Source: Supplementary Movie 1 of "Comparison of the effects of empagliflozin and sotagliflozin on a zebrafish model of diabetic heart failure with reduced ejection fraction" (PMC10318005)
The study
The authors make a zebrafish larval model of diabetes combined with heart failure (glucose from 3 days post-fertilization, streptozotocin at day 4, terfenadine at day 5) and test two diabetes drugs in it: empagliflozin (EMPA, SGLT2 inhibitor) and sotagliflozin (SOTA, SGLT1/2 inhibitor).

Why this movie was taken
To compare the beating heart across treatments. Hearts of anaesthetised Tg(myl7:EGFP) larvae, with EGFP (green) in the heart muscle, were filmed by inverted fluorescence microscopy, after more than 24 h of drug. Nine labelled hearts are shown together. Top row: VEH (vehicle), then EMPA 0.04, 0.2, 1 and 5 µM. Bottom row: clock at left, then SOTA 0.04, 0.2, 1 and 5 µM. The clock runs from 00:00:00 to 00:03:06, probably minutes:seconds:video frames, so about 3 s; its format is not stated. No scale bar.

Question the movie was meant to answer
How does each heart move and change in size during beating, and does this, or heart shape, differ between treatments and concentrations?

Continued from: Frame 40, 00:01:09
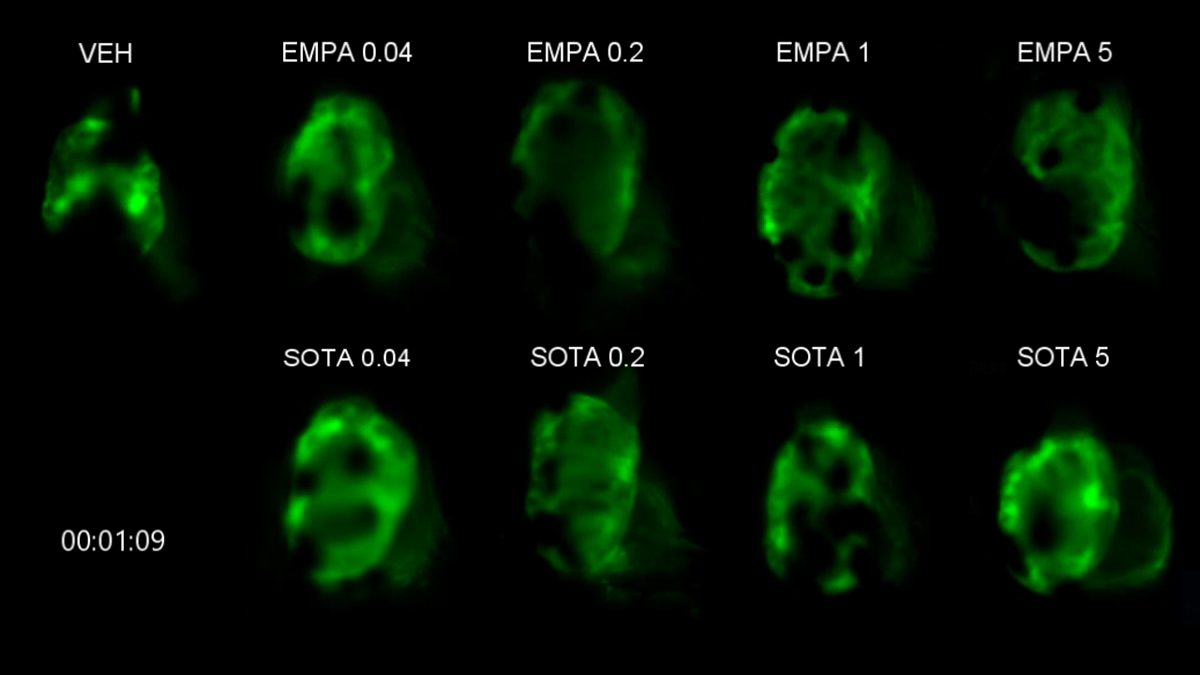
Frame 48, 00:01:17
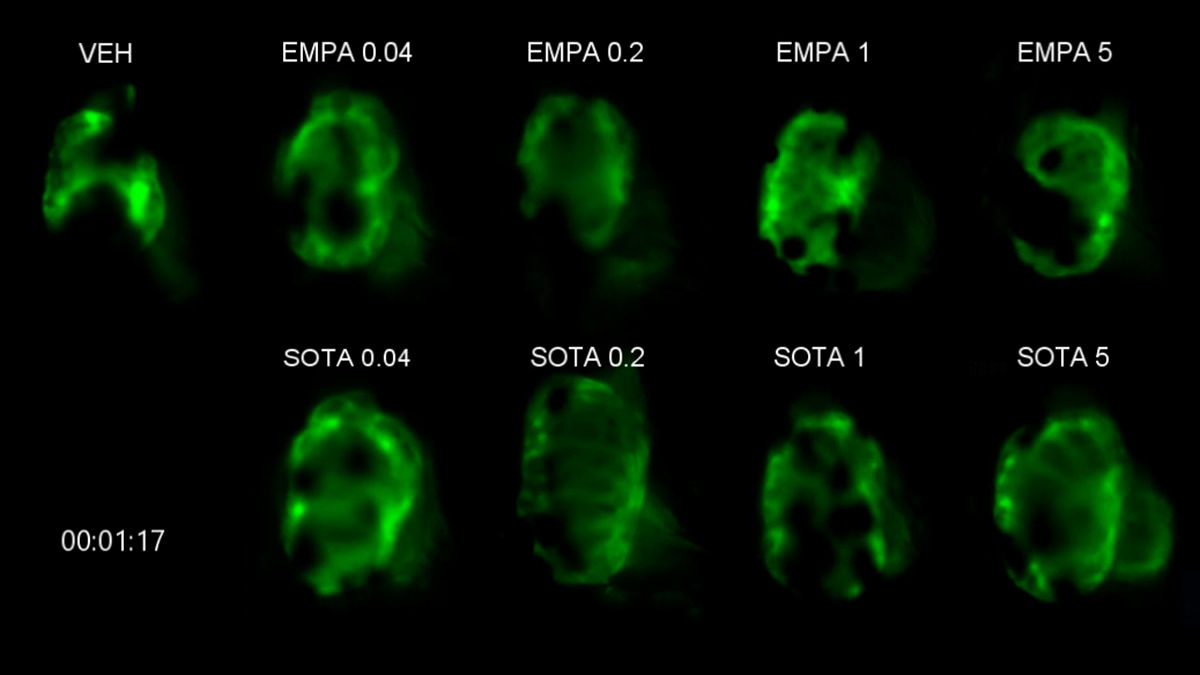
The two chambers exchange volume again in most hearts, and SOTA 0.2 shows that its ventricle does not move as one piece. Its upper end re-extends past the pigment spot while its lower end is still drawn up, then the whole chamber stretches and the crosswise ridges spread. Contraction and relaxation therefore probably travel along the wall, as expected when excitation passes from myocyte to myocyte. SOTA 5 also leaves systole abruptly, its ventricle widening and dimming as the atrium contracts. SOTA 1's outer flank spreads and its atrium brightens, completing a slow refill.

EMPA 1 continues the systole that began at 01:09: its lower end now retracts, its muscle brightens and its atrium enlarges and dims. EMPA 0.2 also shortens markedly. EMPA 5 fills first, then contracts, about 23 frames after its last ejection began, suggesting a slower rhythm like SOTA 1's. EMPA 0.04 and SOTA 0.04 expand clearly.

The visible vehicle muscle finishes drawing in, then begins to lengthen again, another contraction followed by the start of filling.

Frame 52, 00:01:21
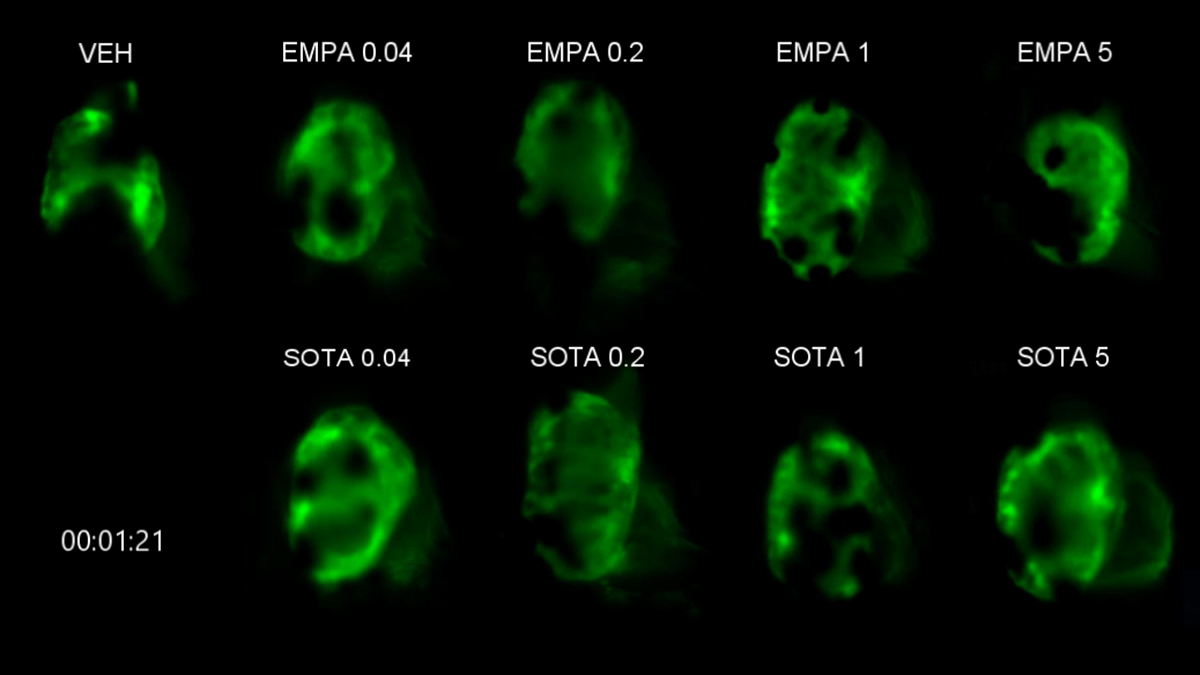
SOTA 0.2 and SOTA 5 begin a fourth systole together, about 12 clock frames after their third, so both pumps hold a rhythm of roughly two beats per second if playback is real time. In SOTA 0.2, the upper end pulls down past the pigment spot; in SOTA 5, the wall and ridges brighten as myocytes shorten, while the atrium enlarges and thins to refill.

SOTA 1 also ejects, its upper end dropping and its flank folding inward. This comes about 23 frames after its previous systole began, so its slower rhythm persists. EMPA 0.04 and SOTA 0.04 contract again, SOTA 0.04 after about 14 frames, and EMPA 5 continues its ejection as its lower rim shortens.

EMPA 1's atrium contracts, its lower edge retracting and brightening, while the ventricle is still notched at both ends and only starting to re-extend at its upper end. This repeats the pattern of 00:24, an atrial beat falling on a ventricle that has not yet relaxed. EMPA 0.2 re-extends at its upper end. The visible vehicle muscle lengthens by several percent as it refills.

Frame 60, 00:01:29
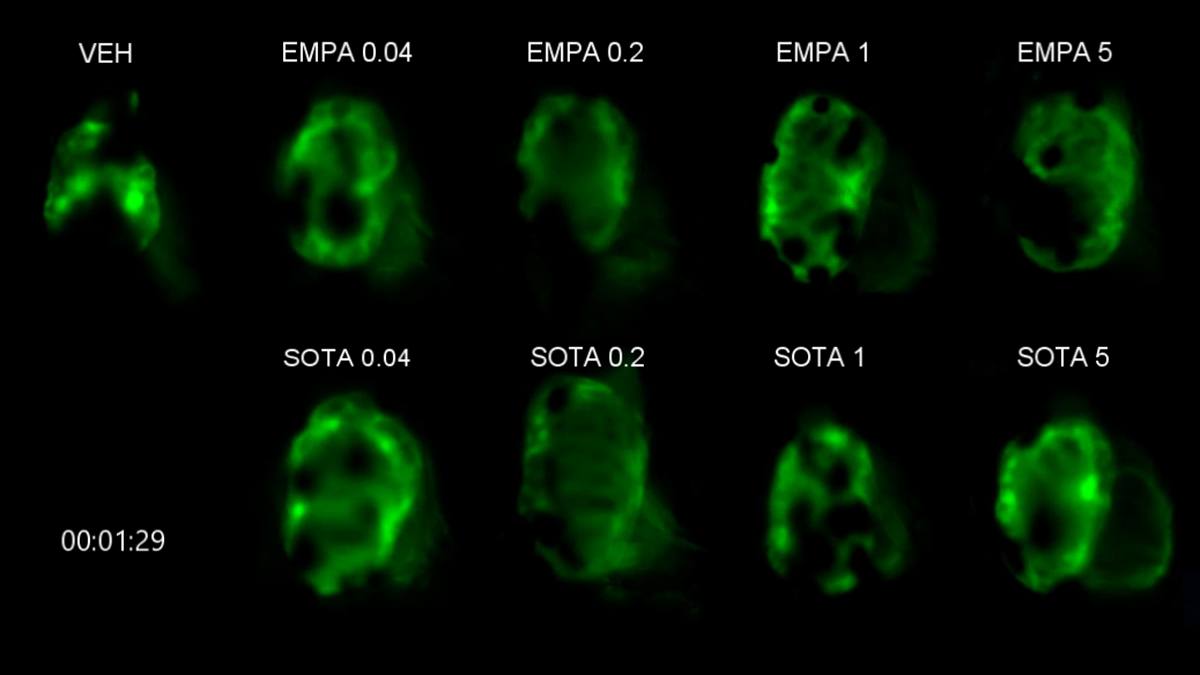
The SOTA 0.2 ventricle completes its fourth ejection and refills. With its upper end already retracted, its lower end draws upward and narrows; then the chamber stretches back past the pigment spot. This repeats the uneven, probably travelling, wall motion noted before. SOTA 5 ejects through 01:25, narrow beside a distended, thin-rimmed atrium, and is just starting to lengthen by 01:29.

EMPA 5 relaxes, its upper end and lower rim extending. EMPA 0.2 dilates and dims, then contracts. SOTA 0.04 expands outward, and EMPA 0.04 fills and then draws in a little.

EMPA 1's upper end re-extends around its pigment spot beside an atrium that has enlarged again, while its lower end stays notched; no ventricular shortening follows the atrial beat at 01:21. SOTA 1 tightens further, then starts to lengthen, and at 01:29 its atrium narrows and brightens although the ventricle has only begun to relax. Both hearts therefore show atrial beats that no new ventricular beat has answered, consistent with 2:1 conduction.

The vehicle stretches fully by 01:25, then its visible muscle draws together, about 21 frames after its last contraction began.

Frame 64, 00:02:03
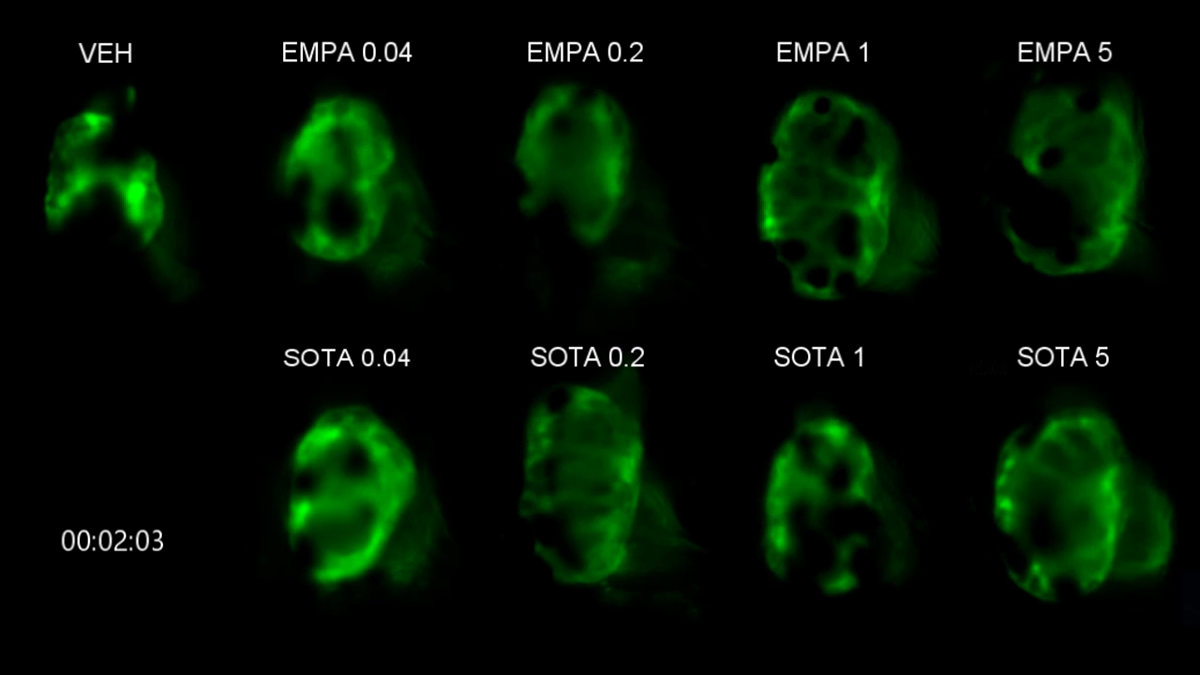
Atrial contraction now completes ventricular filling in EMPA 1 and SOTA 5. In both larvae the atrium brightens as the ventricle dilates: EMPA 1's notched lower end stretches back around its pigment spots, and SOTA 5's ridges spread apart as its wall dims. EMPA 1's atrium last contracted at 01:21, 11 frames earlier, so it has again beaten twice for one full ventricular filling. EMPA 5 also keeps filling, its lower rim lengthening into a thin arc, as expected when relaxing muscle is stretched.

SOTA 0.2 has just filled; its upper end has dropped only slightly, so a fifth systole may be about to begin. SOTA 0.04 contracts from both ends and brightens, about 15 frames after its last contraction, while EMPA 0.04 shortens only slightly. EMPA 0.2 shifts more than it changes size.

SOTA 1's ventricle continues to lengthen, so it is filling, while its atrium dims and relaxes after the beat at 01:29. The visible vehicle muscle has only begun to part after its last contraction.

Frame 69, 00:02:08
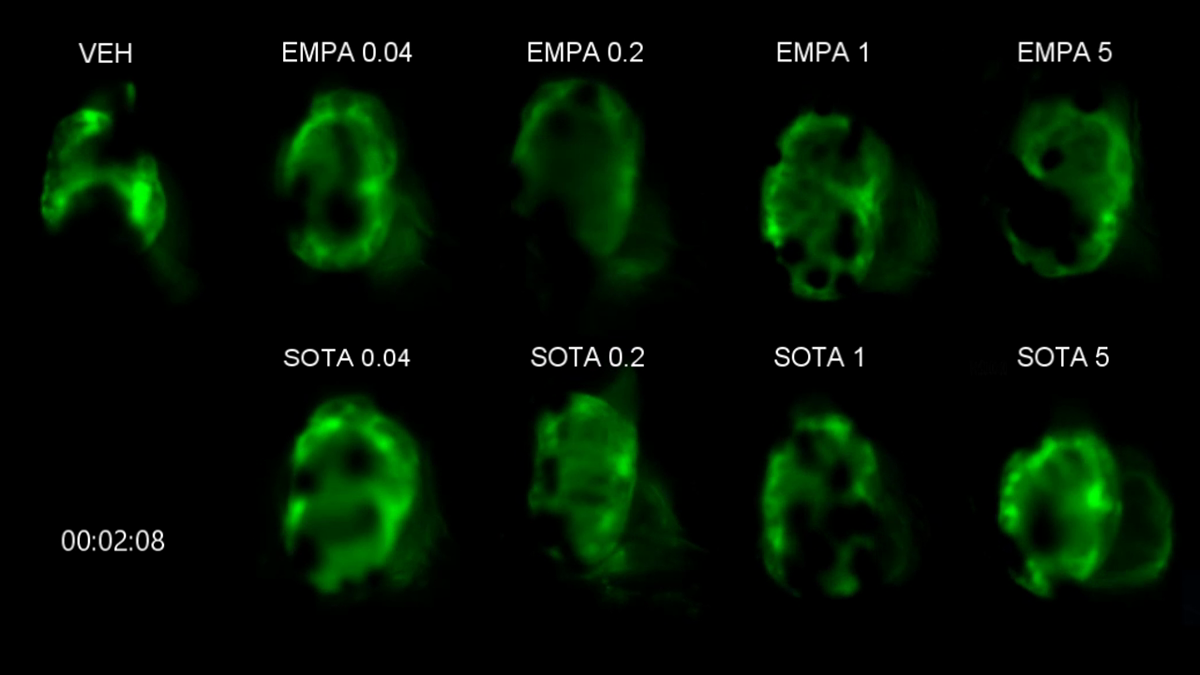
Ventricular systole begins by 02:06 in four larvae. These hearts are unlinked, and their panels are renewed together only about every four frames, so the shared moment is probably partly a sampling coincidence. In SOTA 5, the wall pulls inward and brightens as its myocytes shorten, while the atrium opens into a large, thin-rimmed chamber. SOTA 0.2's upper end now drops clearly past its pigment spot. Both hearts eject about 15 frames after their fourth systole.

EMPA 1 contracts its upper end first while its lower end remains extended and its atrium dims and relaxes. It did the same at 01:09, 27 frames earlier, so this unevenness is probably a repeatable path of activation along the wall. EMPA 5 also starts to eject, roughly 20 frames after its last contraction, supporting its slower rhythm.

EMPA 0.2 instead dilates and dims markedly, EMPA 0.04 and SOTA 0.04 fill, and SOTA 1 lengthens further as it fills. The visible vehicle muscle lengthens by about 6%, part of a gradual refill.

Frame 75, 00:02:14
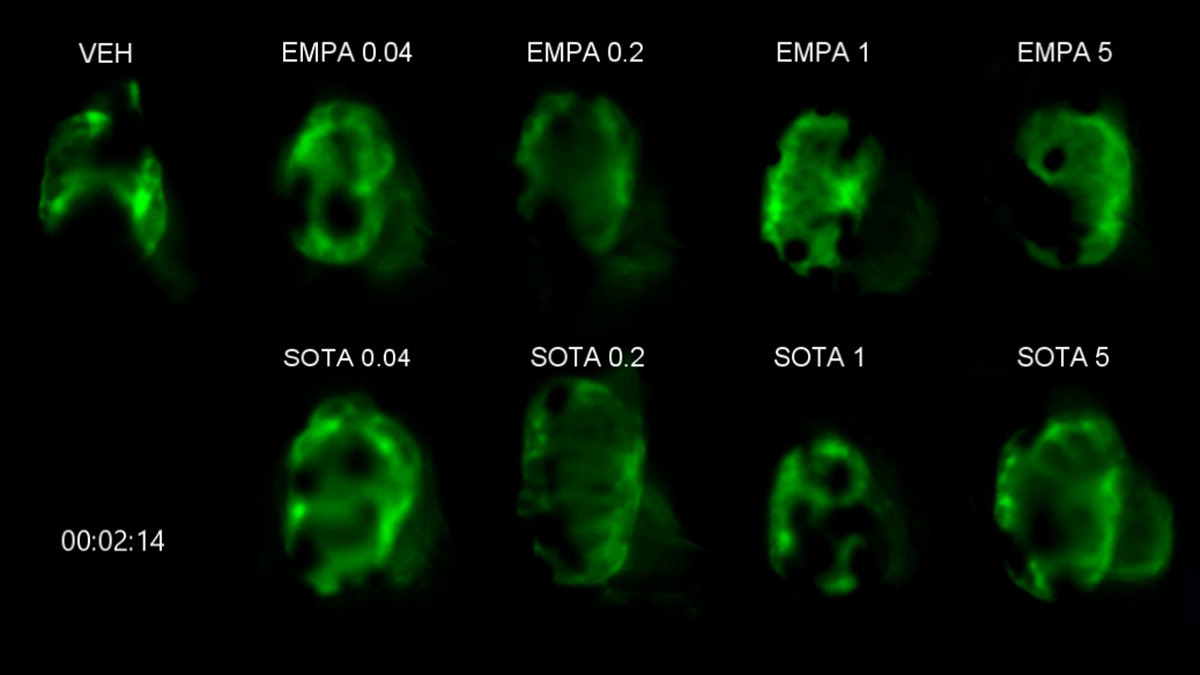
The uneven wall motion of SOTA 0.2 repeats: its upper end has already re-extended past the pigment spot by 02:10 while its lower end is still narrow, and the whole chamber is stretched by 02:14, with its crosswise ridges spread. Relaxation therefore probably follows the same upper-to-lower order as contraction, because myocytes activated first also recover first. EMPA 1 fits such a sequence in systole: its lower end now retracts past the pigment spots, after the upper end, and the atrium dims as it refills.

SOTA 1 stays filled until 02:13, its atrium bright at 02:10, then its upper end drops and the chamber tightens. This comes about 23 frames after its last ejection began, the same interval as before, so its slow rhythm holds. EMPA 0.2 and EMPA 0.04 also contract. EMPA 5 ejects by 02:10 and is beginning to relax. SOTA 5 fills as its atrium shrinks and brightens.

The visible vehicle muscle thins and stretches to its full length, again about 15% longer than in its last contraction, completing another refill.

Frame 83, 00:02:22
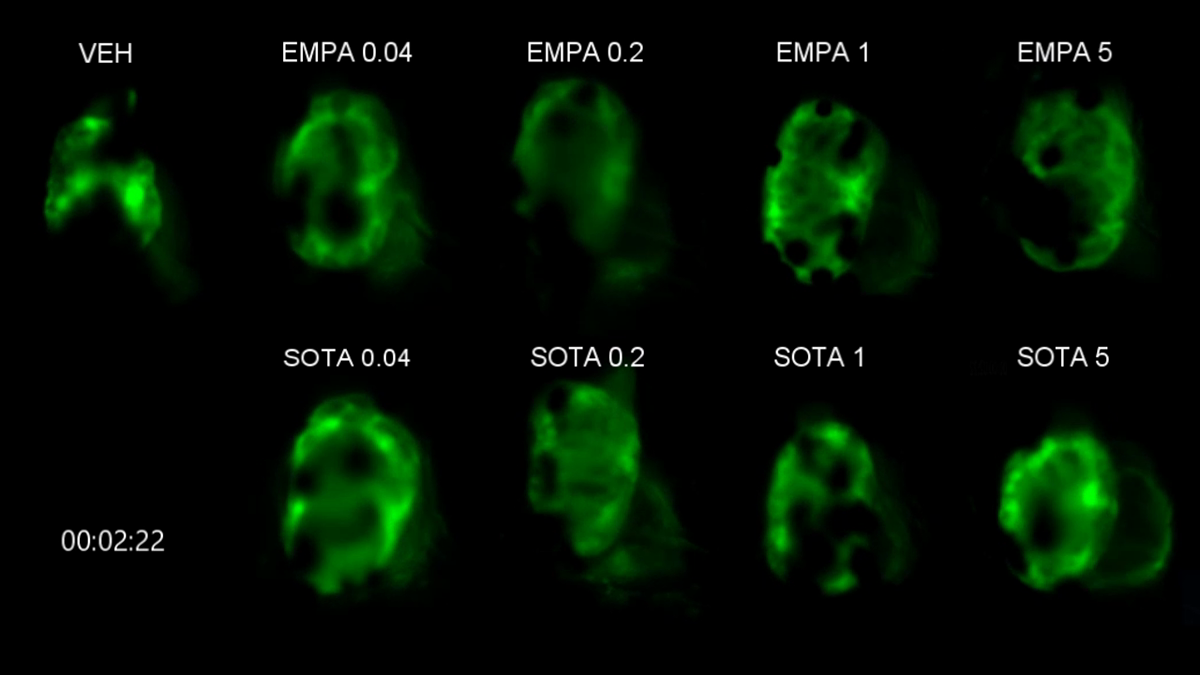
SOTA 5 and SOTA 0.2 enter a sixth systole at about 02:18, roughly 12 frames after the fifth. In SOTA 5, the ventricular edge facing the atrium brightens and draws in first as the atrium opens to refill; by 02:22 the whole wall has tightened, so shortening probably starts near the atrioventricular junction. SOTA 0.2 repeats its upper-to-lower sequence: by 02:22 the upper end has re-extended past the pigment spot while the lower end is narrowed.

SOTA 0.04 looks similar at both ends of the interval only because it contracted by 02:17 and refilled by 02:22. EMPA 1's atrium brightens again at 02:18, more weakly than at 00:24 and 01:21, while the ventricle is still partly contracted. No ventricular shortening follows; the ventricle simply keeps re-extending, mainly at its upper end, as its muscle relaxes. EMPA 5, EMPA 0.2 and SOTA 1 also fill.

The visible vehicle muscle draws together by 02:16 and tightens further by 02:20, roughly 19 frames after its last contraction. That supports a rhythm slower than SOTA 5's, with shortening of about an eighth of its length.

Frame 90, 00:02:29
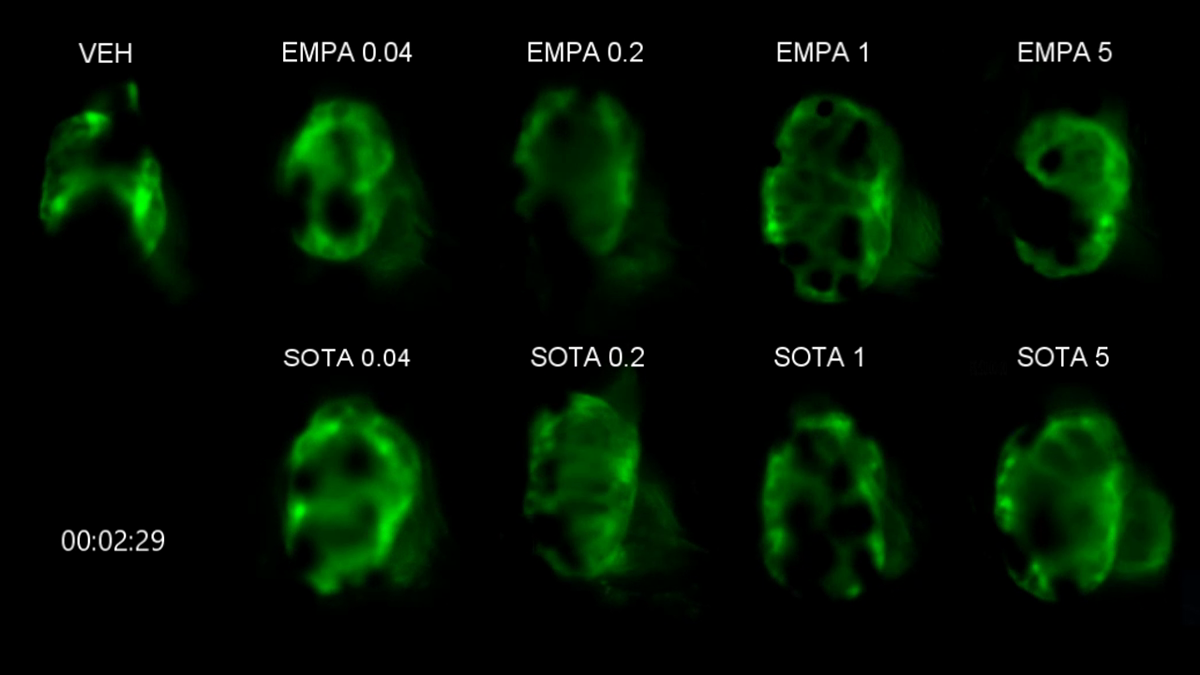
Filling and ejection swap in most hearts, and SOTA 0.2 and SOTA 5, which began their sixth systoles together, drift apart, as expected of unlinked pacemakers. SOTA 0.2 stretches fully by 02:26, spreading its crosswise ridges, then starts a seventh systole at 02:29 as its upper end drops past the pigment spot, about 11 frames after the sixth. SOTA 5 only then refills, its atrium shrinking and brightening as it loads the ventricle. Each image repeats for several frames, so the length of systole cannot be measured closely.

EMPA 1's atrium also brightens strongly as the ventricle's lower end stretches around its pigment spots, completing the filling that relaxation began, 11 frames after its weaker atrial beat at 02:18. EMPA 5 fills by 02:26, then ejects at 02:29, about 23 frames after its last contraction began, so its slow rhythm holds. EMPA 0.04 and 0.2 contract modestly, SOTA 1 fills as its atrium brightens, and SOTA 0.04 barely changes.

The visible vehicle muscle spreads and thins to its full length after its last contraction, another refill.

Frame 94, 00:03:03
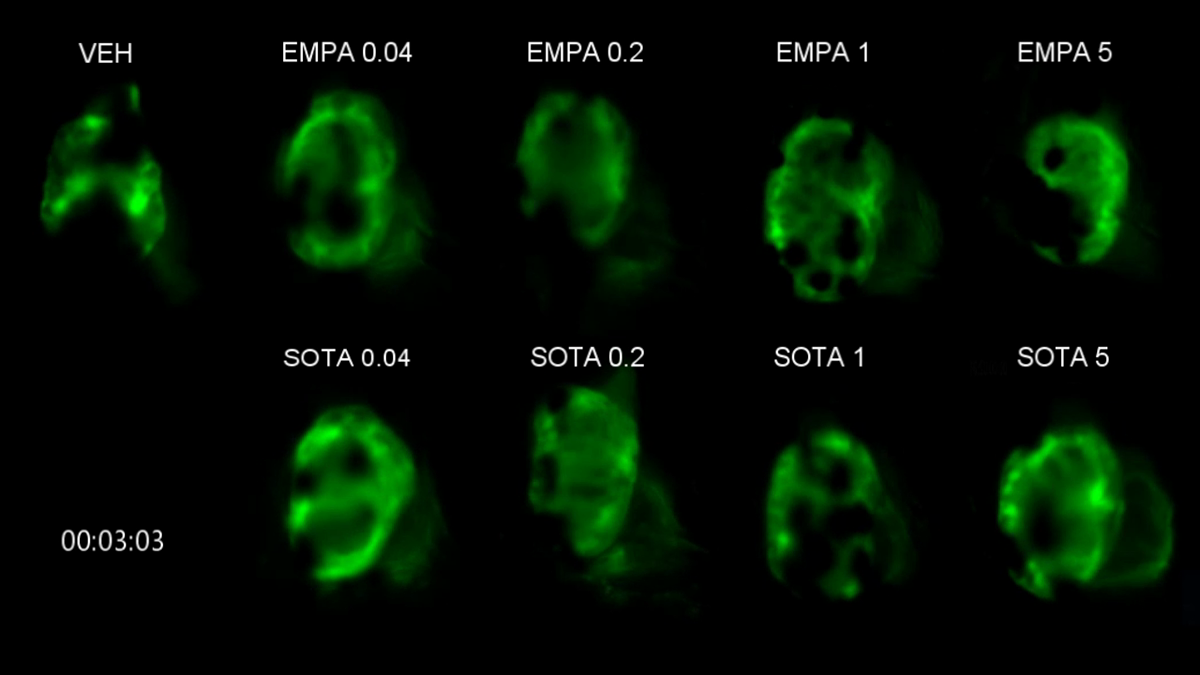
Ventricular systole begins in EMPA 1, SOTA 5 and SOTA 1 by 03:03. In EMPA 1, the upper end retracts while the lower end stays extended and the atrium dims as it relaxes, the fourth upper-first onset after 00:12, 01:09 and 02:06, strengthening the case for a repeatable activation path. The last three intervals are each 27 frames, and each contained one atrial beat that the ventricle did not answer. A regular ventricle at half the atrial rate points to 2:1 conduction rather than a slow pacemaker.

SOTA 5 starts its seventh systole about 15 frames after its sixth, again brightening along the edge facing the atrium while its lower tip remains extended, as expected if shortening starts near the atrioventricular junction. SOTA 1 contracts about 19 frames after its last ejection began, keeping its slower rhythm. SOTA 0.2's upper end has already re-extended while its lower end narrows.

EMPA 5 keeps ejecting, its lower rim shortening; SOTA 0.04 and EMPA 0.2 contract, and EMPA 0.04 fills. The vehicle draws in slightly from its stretched state, probably the start of another contraction.

